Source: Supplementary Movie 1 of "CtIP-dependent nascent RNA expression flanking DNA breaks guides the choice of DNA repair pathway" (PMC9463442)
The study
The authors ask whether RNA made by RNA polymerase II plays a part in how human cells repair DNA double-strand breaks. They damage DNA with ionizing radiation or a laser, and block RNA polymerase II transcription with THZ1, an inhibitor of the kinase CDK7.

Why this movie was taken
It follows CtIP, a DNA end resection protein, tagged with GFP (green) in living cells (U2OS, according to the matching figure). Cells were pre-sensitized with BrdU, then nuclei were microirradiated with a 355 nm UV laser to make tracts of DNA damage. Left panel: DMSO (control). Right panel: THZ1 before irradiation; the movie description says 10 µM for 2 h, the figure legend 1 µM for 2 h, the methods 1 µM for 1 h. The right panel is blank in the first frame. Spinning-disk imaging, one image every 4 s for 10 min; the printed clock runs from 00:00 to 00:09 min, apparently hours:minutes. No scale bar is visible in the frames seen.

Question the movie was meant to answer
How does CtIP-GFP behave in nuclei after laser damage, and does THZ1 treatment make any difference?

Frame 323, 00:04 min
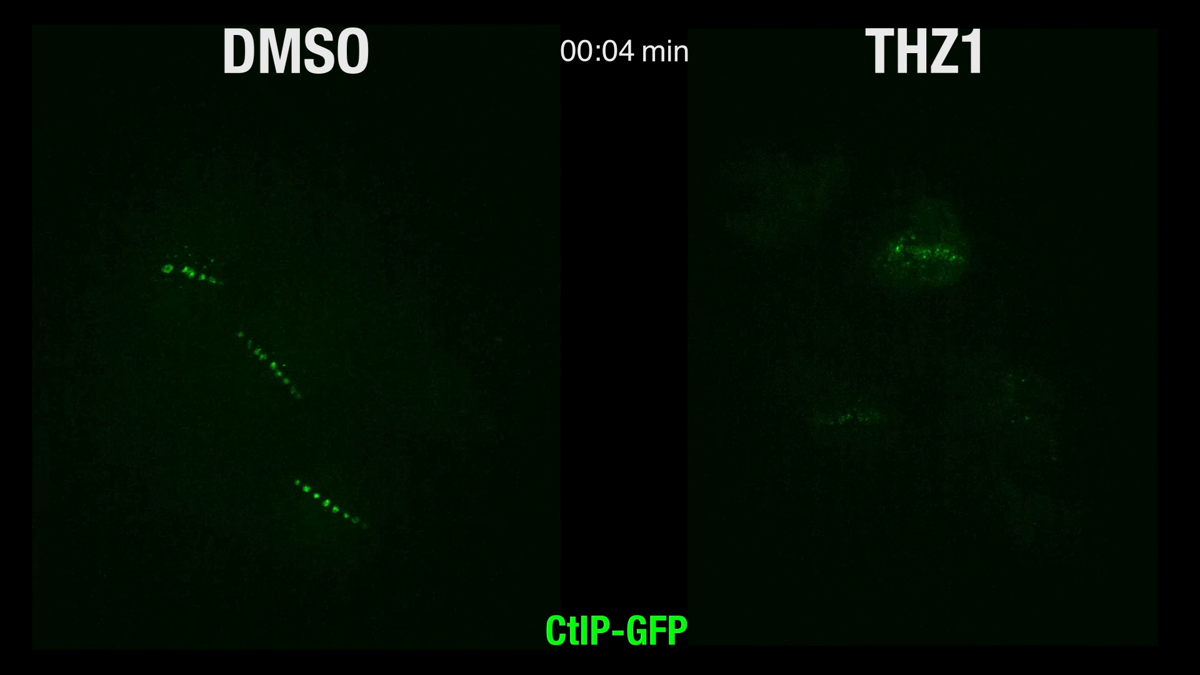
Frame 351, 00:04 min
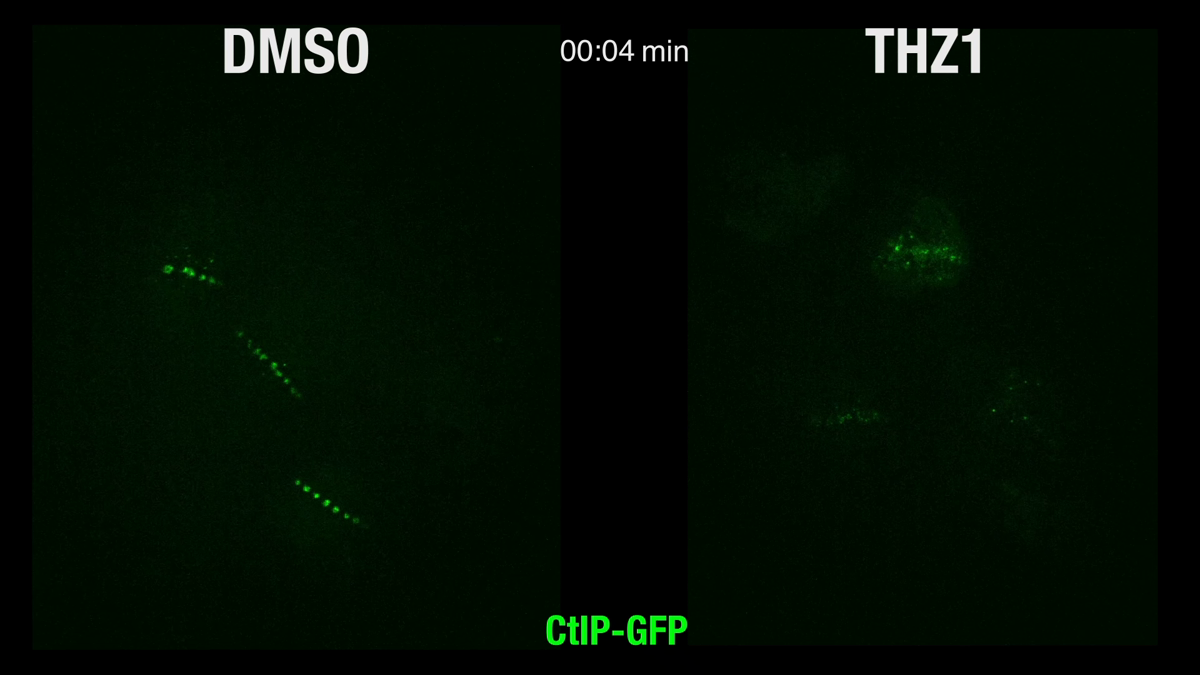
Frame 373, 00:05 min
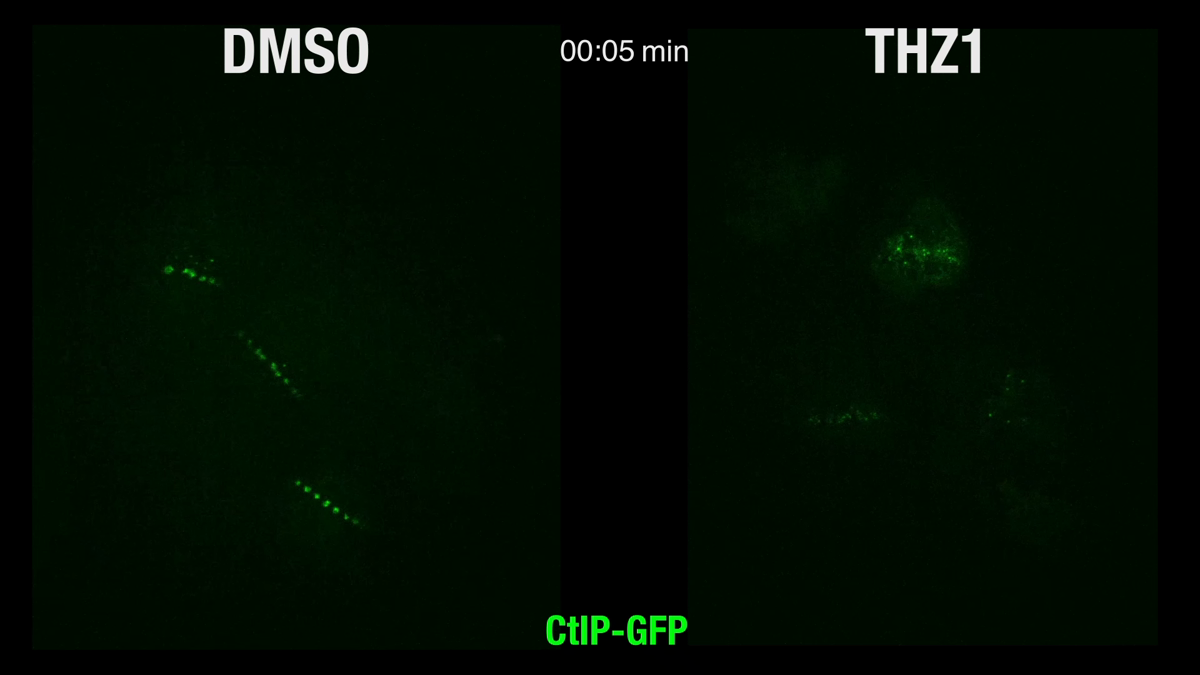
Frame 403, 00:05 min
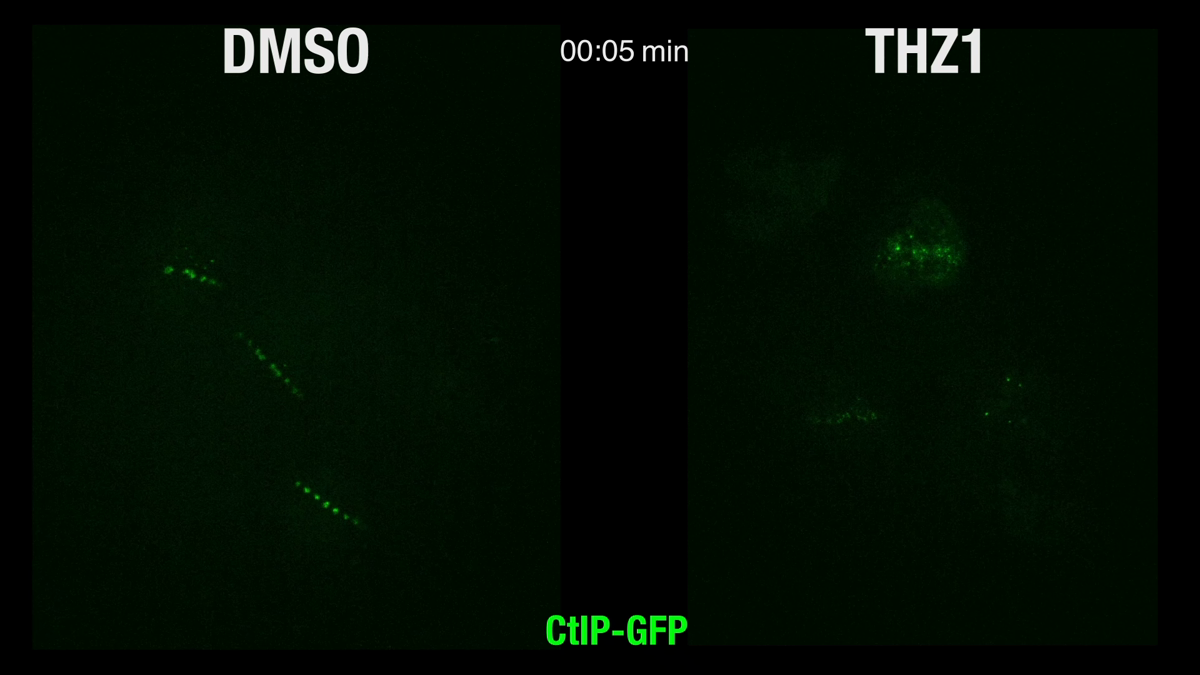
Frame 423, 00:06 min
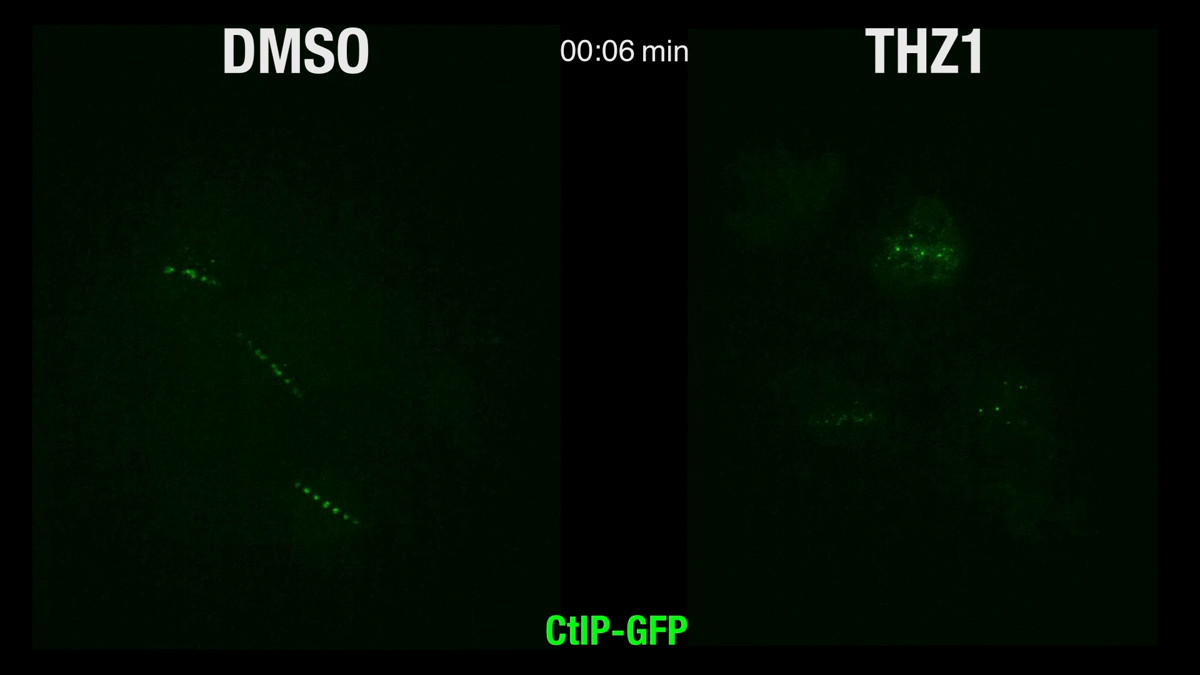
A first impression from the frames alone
Control nuclei lose bound and diffuse CtIP together, while treated nuclei largely keep theirs. Seen: after their peak the control beads fade in place and the surrounding nucleoplasm dims with them. By my notes' estimate, about two-thirds or more of total nuclear signal is lost, against about a seventh in the lobed treated nucleus. Established: simple release from repaired breaks should return CtIP to the diffuse pool. Inference: after damage, active cells may degrade, export or modify CtIP, and THZ1 may slow this. From other work, CtIP lacking a cluster of CDK sites leaves laser damage more slowly (PMC3585124), and CDK7 activates cell-cycle CDKs. Stronger bleaching or focus drift in the DMSO panel is the main alternative. The lowest track's beads do not broaden, which makes simple defocus less likely there.

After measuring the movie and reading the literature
Fading control nuclei may be losing focus
In three untreated cells the glowing repair protein fades from the whole nucleus after laser damage, but the outlines of those nuclei also blur more than dimming explains, so a focus change is the likeliest cause and the movie cannot show that cells remove the protein.

What cannot be tested comes first: there is no z-stack, inert marker, second movie or in-focus unirradiated control nucleus, so the cause below is inferred.

When CtIP moves to a laser track, a fixed pool should shift from nucleoplasm to beads and return on release. The first reader saw control nuclei lose both pools while THZ1 nuclei kept theirs, and suggested that active cells degrade or export CtIP.

The fading is there. Three of three control nuclei lose 70-80% of ring-subtracted signal (40-47% against the panel corner) and keep 13-19% of peak track excess. Two of two measured treated nuclei lose 15% and about 24%, and keep about 82%. The early part is ordinary: control nucleoplasm dims from laser onset while totals stay nearly flat to about frame 245, as recruitment predicts.

The later loss comes with blurred outlines. At frame 250 the edge is more than 1.5 times broader in 9 of 10 sectors of the lowest nucleus and 7 of 9 of the middle one, but only 3 of 8 of the top one, which reaches 7 of 8 at frame 400. Nuclei that were only dimmed gave 1-3 sectors at frames 250-323. In the lowest nucleus 6 of 10 sectors also moved inward while bead spacing changed about 2%. Spots sharpened in one cell nearby whose diffuse signal held to frame 480. A focus change explains these together; degradation does not predict the blur.

Several measurements cut against this reading. Beads of the lowest nucleus keep their width, which I can explain only by assuming tracts extended in depth. Treated nuclei also have inward-moving edges (9 of 11, 4 of 5 and 10 of 14 sectors) without comparable loss, although two of those three stay sharp. The top control nucleus's bead spacing shrinks 12%, so contraction or tilt may be involved. I therefore lower the focus explanation to about 65%, with bleaching and true release as the main alternatives.

The paper plots a milder post-peak fall (Fig. 4b) without discussing it in the passages read, and describes no focus or bleaching correction there. Its blot shows no CtIP fall 15 minutes after irradiation, under different damage. Elsewhere, CtIP leaves laser sites, more slowly in CDK-site mutants, and a methods paper shows drift imitating dissipation.

Verdict: observation confirmed in these five nuclei, interpretation not supported, probably mostly an imaging artefact. The comparison of release between these control and treated cells should not be read from this movie.

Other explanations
(a) Degradation, export or quenching of CtIP in active cells, slowed by THZ1: about 6%. For: 3 of 3 control nuclei lose both pools, 2 of 2 treated do not. Against: does not predict edge blur. Supplementary Fig. 1d shows no fall in total CtIP 15 min after 5 Gy in siNT cells (one blot, by eye, different damage; weaker at 30 min than at 15 and 60, on a separate membrane). Proteasome test: cannot be run.
(b) Stronger bleaching in DMSO as main cause: about 12%. For: illumination settings per panel are unknown. Against: near-flat totals over frames 121-245 in 3 of 3 nuclei, the 1 right-hand cell holding to frame 480, haze down only 6-17%. Recruitment from out of plane, a cell coming into focus and unknown haze origin weaken these.
(c) Real release with return hidden by defocus: about 12% as main cause, likely as a contributor. D3 bead excess falls faster than nucleoplasm (ratio about 4.7 at 360, 2.0 at 600), and Fig. 4b declines.
(d) Nuclear contraction or tilt: possible in T1 (thresholded area 6893 to 4489 px) and D1; would not alone lower summed signal. About 5%.

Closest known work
PMC9683346 (opened, passages) is nearest: in laser microirradiation, movement of the damaged region out of the measured ROI looks like dissipation, and bleaching is corrected by assuming constant total nuclear fluorescence. Same kind of error; differs in being lateral drift of PARP1, and it says out-of-plane rotation is not corrected. PMC3585124 (opened, passages): U2OS EGFP-CtIP leaves laser sites, wild type faster than 5A-CDK and 3A-ATM mutants; no nuclear-total loss in passages read. PMC5007465 (opened, passages): CUL3-KLHL15 turns over CtIP; GFP-CtIP wild type and Y842A accumulate similarly at tracks. PMC7368859 (opened, passages): APC/C-CDH1 degrades CtIP in G2, opposed by SKP2. PMC10252496: search hit only. Left as new: nothing biological; only the caution that this movie's control fading is confounded.

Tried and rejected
Fixed-mask loss in T4u (-36%) rejected as a bleaching estimate, since its shape changes; shape-following mask gives -13%. Adaptive masks rejected for late DMSO nuclei: they spread into haze. D3 bead fit at 630 returned none although beads are visible, so 560 is used. The first edge test used only D3; its upper wedge (52 to 36 px) had a soft edge from the start (40 px), so a check replaces it. The 150-200 degree wedge and T1 wedge widths of a check rejected (wide even early; beads dominate). Inward edge movement alone rejected as proof of DMSO-specific drift, because THZ1 nuclei show it too. Edge fits of D2 after frame 323 are unreliable (contrast 1.4-3.3). Nucleolus search rejected after 165: beads dominate.

